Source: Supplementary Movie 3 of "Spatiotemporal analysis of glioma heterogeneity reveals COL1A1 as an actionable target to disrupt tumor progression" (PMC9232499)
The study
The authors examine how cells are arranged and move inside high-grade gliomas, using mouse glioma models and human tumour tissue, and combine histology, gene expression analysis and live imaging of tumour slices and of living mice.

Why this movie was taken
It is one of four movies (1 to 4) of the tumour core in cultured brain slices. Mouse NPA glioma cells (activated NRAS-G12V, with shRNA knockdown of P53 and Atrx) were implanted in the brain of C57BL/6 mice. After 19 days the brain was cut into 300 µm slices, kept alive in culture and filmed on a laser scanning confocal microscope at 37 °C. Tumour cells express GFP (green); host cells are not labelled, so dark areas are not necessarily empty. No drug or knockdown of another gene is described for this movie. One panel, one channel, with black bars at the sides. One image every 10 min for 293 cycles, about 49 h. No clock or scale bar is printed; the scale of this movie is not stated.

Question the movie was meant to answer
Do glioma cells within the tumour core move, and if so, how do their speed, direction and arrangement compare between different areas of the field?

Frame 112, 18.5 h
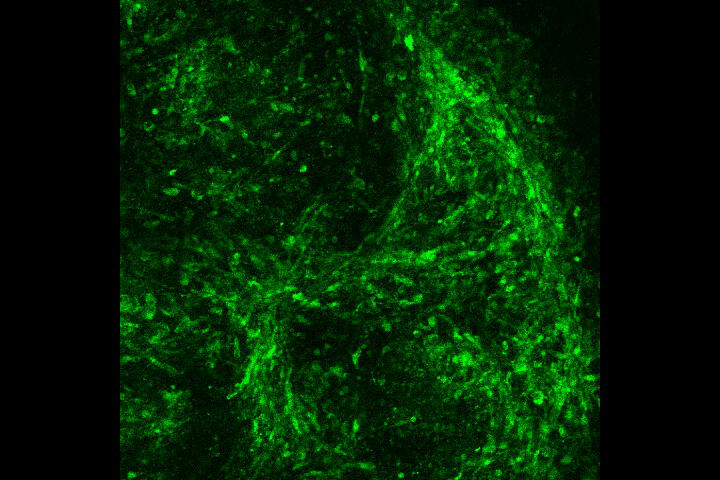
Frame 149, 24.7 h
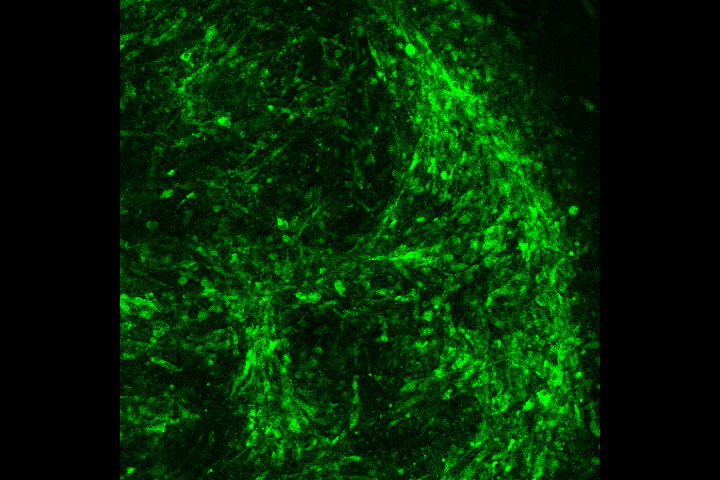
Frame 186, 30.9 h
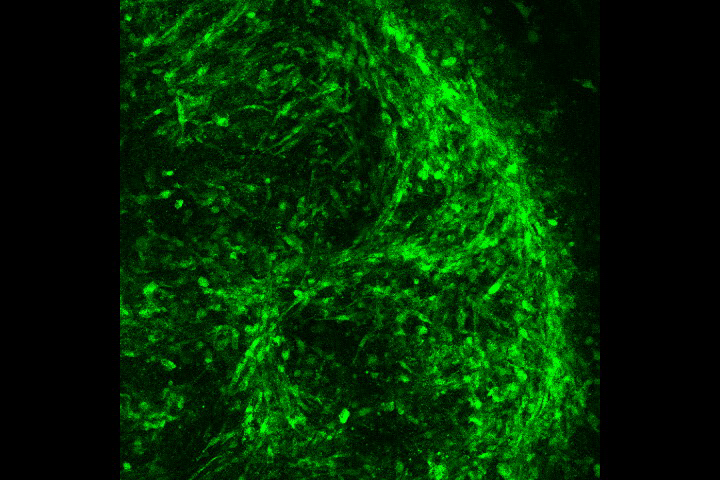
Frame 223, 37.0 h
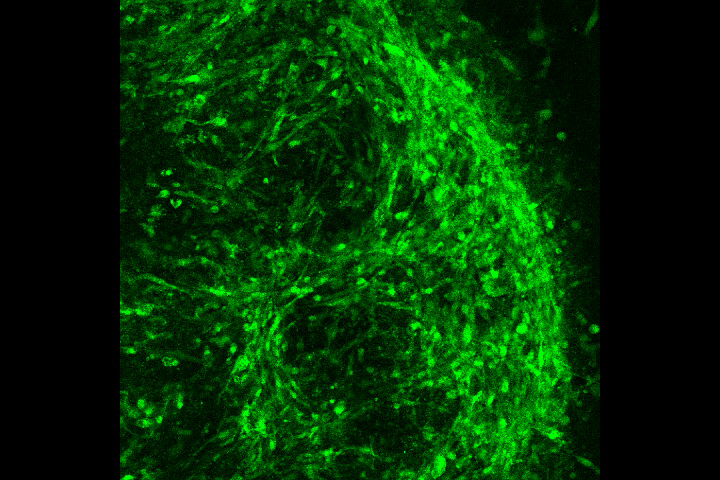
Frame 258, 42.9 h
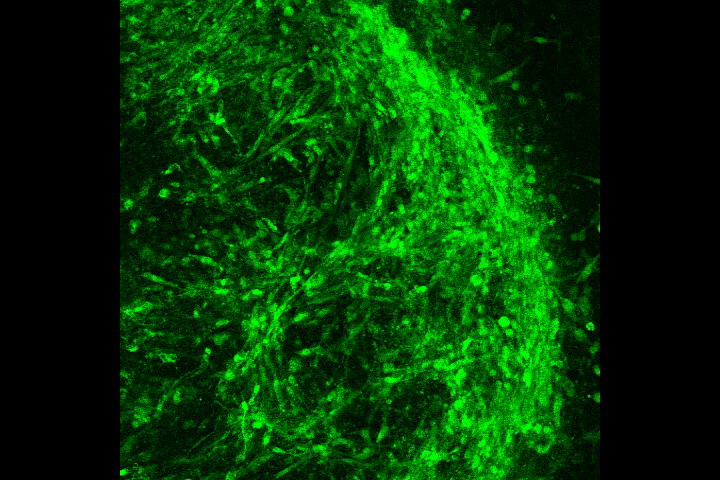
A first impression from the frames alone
A halo of rounded cells gives way to a sharp tissue edge and then to a new zone of spindle and branched cells. Early, dim rounded cells form a wide halo beyond the long bundle. By about 25 to 34 h the halo has thinned and the bundle has a smoother, denser convex edge; later, elongated and branched cells occupy the darker zone beyond it. The halo cells may be drawn into the bundle, compacted by tissue convergence, lost in depth, or converted to a migratory shape. An edge that compacts while individual cells spread outside it would mean that cohesion and escape occur at the same margin. The population change is seen; conversion of the same cells is not.

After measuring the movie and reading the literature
Tumour edge moves inward as cells appear outside
In one cultured slice of a mouse brain tumour, the dim band of round cells outside the dense edge is still there at the end, though it looks fainter beside a brightening bundle and may have lost cells, while more moving, shape-changing tumour cells appear in the dark zone beyond it.

The tests that would settle this were not possible or not run: no halo cell was followed one by one, this movie has no z-stack, and host cells and lineages are unmarked. What follows is about populations in one plane of one field.

The firmest part is the outer zone. Detections of motile GFP cells per unit area rise about 2.4 to 5 times, depending on baseline and threshold, from 44 tracks in all, 39 of them starting from frame 100 on. The rise is uneven, with a dip at frames 101-125. The change in shape is weak: elongated fractions of 0.17-0.45 before frame 176 overlap 0.44-0.50 afterwards, and branched cells were already outside in the first 40 frames.

The halo does not vanish; it is still visible late, and its fixed-offset width and brightness do not fall. But those measures can be propped up by brightening. Relative to the bundle, halo signal drops by about 38%, relative width narrows in 3 of 4 row bands, and blobs drop from 72 to 44 before recovering to 58. Partial loss is therefore open. The edge looks harder because the dim shoulder falls below a quarter of the bundle; its steepest slope does not increase.

Bundle and both halo patches end 27-35 px further in, while the left core moves 3 px. The halo was ahead of the bundle by 3-7 px at frames 100 and 200, which leaves room for limited compaction. What moves the tissue is unknown.

Conversion of halo cells is untested. Of 36 late outer tracks, 9 start at the tumour side, 6 at the field edge and up to 21 in situ; broken tracks inflate the last. In 17 of 25 tracks the outline is at some time round and at some time long, with segmentation error included, so shape in a snapshot is a poor label.

Outer motile cells appear in 3 of 3 other core movies, but a sustained rise in only 1 of 3. The halo sequence was tested in none.

The source figure for this movie (Fig. S19) leaves the outer zone unanalysed; the paper reports single and collective invasion at the border (Fig. 8). A reviewer suspected overgrowth of slices, answered with depth data for another movie. Alieva and colleagues, the nearest paper opened, describe borders where invading and retreating cells coexist and some regions move inward. What is left as new is one slice where both are seen together, with no demonstrated link. I rate it low.

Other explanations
A. Halo cells are drawn into or compacted against the bundle: about 15% as the main event. For: halo leads the bundle by 3-7 px at frames 100-200, relative width narrows in 3 of 4 bands, blobs 72 to 44. Against: fixed-offset width does not fall, final shifts are similar, halo still visible. Needed test, tracking single halo cells, not run.
B. Halo cells convert into the outer cells: about 5% as the main source. For: 9 of 36 late tracks start at the tumour side; outer cells change shape. Against: 27 of 36 do not start there. Lineage untested.
C. Outer cells come from another plane or overgrow the slice: about 35% as a contributor. For: up to 21 of 36 late tracks start in situ; median 2.26 px/frame (about 24 um/h if the field is 850 um, an assumed scale, and inflated by centroid jitter); a reviewer raised overgrowth. Against: Methods place the plane mid z-stack, documented for Movie 6, not this movie.
D. Brightness or display only: rejected for the outer cells (scaled threshold). It explains some of the hard-edge look, but if the brightening is a global gain, it would hide a true halo loss of about 38% relative to the bundle; not separable here.
E. Halo lost in depth: about 15% as a contributor. For: outlines blur. No z-stack.
F. Some outer cells are host phagocytes carrying GFP: about 5%; no marker.

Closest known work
Nearest: PMC6375955 (Alieva 2019, passages opened). Intravital glioma borders: well-defined borders, invasive margins and diffuse single-cell infiltration; invading and retreating cells coexist, and some regions shift inward. Left as new here: only that an inward-moving edge and outer single cells are seen at one margin of one slice over 49 h.
PMC9232499 (source, opened): isolated and collective cells at the border of the same tumour model; no edge or halo time course found.
PMC11078555 (opened): breast and cervical spheroids and explants; surface tension keeps clusters compact while cells may escape. Same general idea; different tumour and matrix.
PMC5789681 (opened): slice assay; glioma cells seeded on top migrate on the slice surface. Relevant to rival C.
PMC11095212 (passages opened): oncostream assembly and disassembly; no margin halo in what was read.
PMC7244185 (abstract only): cell elongation promotes stream formation in a model.

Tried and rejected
Per-row edge profiles were noisy because the peak jumped between bundle strands; they were replaced by aligned profiles, but their narrowing in 3 of 4 bands is reported as counter-evidence. Phase correlation failed on an option and was replaced by whole-pixel local cross-correlation. Contour roughness was too noisy. Counts were repeated with a brightness-scaled threshold; the halo width and blob thresholds were not rescaled. Counts in other movies use hand-chosen corners and other thresholds, so only within-movie trends are used.

